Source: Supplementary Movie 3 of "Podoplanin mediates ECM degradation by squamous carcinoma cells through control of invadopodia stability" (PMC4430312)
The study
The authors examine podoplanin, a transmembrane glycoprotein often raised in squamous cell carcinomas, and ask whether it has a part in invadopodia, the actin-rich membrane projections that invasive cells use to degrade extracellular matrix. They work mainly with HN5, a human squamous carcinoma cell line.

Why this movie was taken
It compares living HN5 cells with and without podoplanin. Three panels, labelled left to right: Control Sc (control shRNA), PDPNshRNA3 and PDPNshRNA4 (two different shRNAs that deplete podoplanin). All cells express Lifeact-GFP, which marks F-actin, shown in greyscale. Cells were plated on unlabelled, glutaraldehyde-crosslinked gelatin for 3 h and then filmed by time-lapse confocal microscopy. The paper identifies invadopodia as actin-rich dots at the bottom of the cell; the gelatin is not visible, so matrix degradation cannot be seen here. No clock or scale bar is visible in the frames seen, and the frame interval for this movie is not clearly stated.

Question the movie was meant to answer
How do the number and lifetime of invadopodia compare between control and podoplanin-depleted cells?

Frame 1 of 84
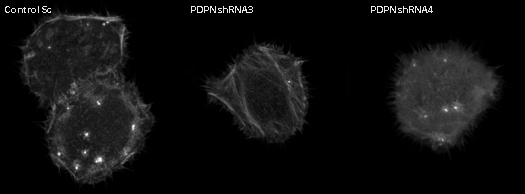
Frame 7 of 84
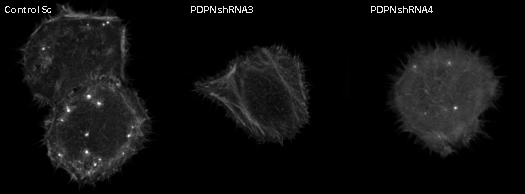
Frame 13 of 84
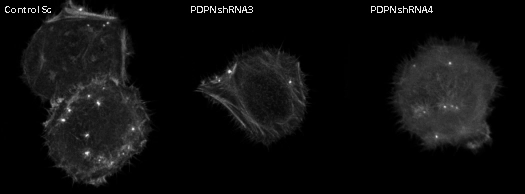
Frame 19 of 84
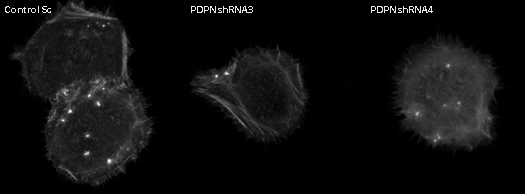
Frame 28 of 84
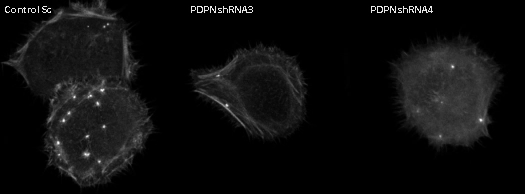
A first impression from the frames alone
One core site migrates steadily across the ventral surface through repeated collapse and rebuilding. The upper site ends well displaced toward one side margin, by roughly a sixth to a fifth of the cell width between frames 1 and 41. It breaks up near frame 22, rebuilds by frame 28, dims at frame 34, recovers by frame 38, spreads at frame 41 and returns by frame 46, with most of the net shift in one direction. The edge punctum barely moves from frame 22 on, so stage drift does not explain it. The basal punctum also creeps sideways between frames 31 and 57. Invadopodia are usually described as fairly anchored. A core that repeatedly re-nucleates on one flank would widen the area it can digest and would make a 'long-lived' site a series of short cores. Biased re-nucleation is a guess; sliding of the ventral cortex is the main alternative.

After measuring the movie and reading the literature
Some invading actin spots travel rather than staying put
One actin spot at the base of a podoplanin-depleted cancer cell travels about a fifth of the cell's width, but it mostly glides while lit rather than hopping through collapses, some control spots travel too, and moving invadopodia are already known.

What went against us comes first. This is one core in one sh4 cell, with no gelatin or second invadopodium marker, so digestion and cause are untested. The nearby cortex is not entirely still, so I cannot say whether the core moves itself or is partly carried.

The first reader saw an actin core wander across the ventral surface while breaking up and rebuilding, and guessed that it advances by re-nucleating on one flank. The sighting is correct. The core shifts about 23.5 px over frames 1-41, near 22% of the cell's diameter, while an edge punctum moves under 4 px in 60 frames. The dim phases are real. Linking across them is a judgement: a stricter tracker cuts the track there.

The guess fails as the main cause. After an early 5 px shift the core stalls until about frame 25, then moves about 1.3 px per frame for 13 frames while visible throughout. About 20 of 24 px of progress falls in lit steps, though the few dim steps are individually as long. Across the first collapse it moves under 2 px. There a small satellite outlives the parent and regrows. Actin added on one side of a lit core, below the resolution, would look the same as gliding and is not excluded.

The whole ventral cortex does not slide: texture 12-18 px away is still, and other puncta do not share the motion. But over two-frame steps texture 6-14 px away shifts about 1 px, and a synthetic core over unmoved cortex gives none. A local patch moves at least partly with the core.

Nothing ties this to podoplanin loss. Of interior tracks lasting 20 frames or more, 5 of 26 in the two control cells move at least 8 px, against 2 of 4 in sh4 and 0 of 1 in sh3, too few to compare. The longest control tracks (22-25 px) may contain identity swaps, but an inward-drifting control core is visible by eye. In Movie 2 at least two gelatin holes lengthen into trails while others stay compact; in Movie 1, 0 of 4 cores moves more than 4 px relative to a fifth.

The source paper reports oscillations and sites often held in a single location. Its Figure 4 shows wandering lines and a sloping gelatin track, without comment found. Moving invadosomes are established in Src fibroblasts, and laterally moving invadopodia leaving tracks in nasopharyngeal carcinoma.

So the movement is real and of a known kind. What remains is succession by a surviving satellite, seen at two break-ups of one core.

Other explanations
1. Biased re-nucleation (first reader's guess) as main cause: about 10%. Across the first collapse (frames 20-26) the core shifts only 1.3 px right and 0.9 px up; a satellite 2-3 px away outlives the parent. At frames 41-45 two dots remain and the lower runs from y=73 to y=81. Against this rejection: dim steps are as long as bright ones, and treadmilling below the resolution, with new actin added on one side of a lit core, cannot be told from gliding.
2. Local cortical patch, up to about 14 px around the core, carrying or being dragged by it: about 20% as the sole driver. Supported by the two-frame texture shift; against it, single-frame shifts are 0-0.33 px.
3. Whole ventral cortex sliding or cell rotation: less than 5%; outer texture, edge and central puncta do not share the motion.
4. Stage drift: less than 3%.
5. Separate cores linked by eye: possible at frames 24-27 and 43-45.
6. Podoplanin loss: untested; one cell per shRNA, and control cores also travel (5 of 26 tracks at least 8 px).

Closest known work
Nearest: PMC5773524 (passages read). Live Lifeact cores and paxillin rings of invadosomes move in NIH-Src cells; liprin-alpha1 loss reduces motility but not persistence, and motility is proposed to widen degradation. Same: mobile cores and the functional idea. Differs: Src fibroblasts; no core followed through dim phases in the passages read.
PMC10108171 (passages read): nasopharyngeal carcinoma invadopodia that move laterally and leave tracks under LMP1 plus TNF-alpha; with one stimulus they stay put, dissipate and re-form elsewhere. Same: lateral movement and collapse-and-reform in carcinoma cells. Differs: needs co-stimulation there, not applied here.
PMC4103095 (passages read): automated Lifeact puncta tracking; no lateral drift in those passages.
PMC5765046 (abstract only): fission of podosome rosettes.
Left as new: at most, core succession by a surviving satellite (2 events).

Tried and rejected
A check texture shifts: noisy (one hit the search limit) and contaminated by the core; they suggested co-motion of about 10 of 16 px. Replaced by masked ensemble rings with an imposed-shift control and a synthetic core over unmoved cortex. The latter went against my first claim of independence from the cortex, which I have narrowed.
A check control tracks of 25 and 13 px lie in a crowded region; the stricter tracker does not keep the 25 px track but gives a different 22 px one. Identity swaps are possible for both. By eye an upper-right control core does drift inward, splitting on the way. A hand-seeded re-track failed through misplaced seeds and is not used.

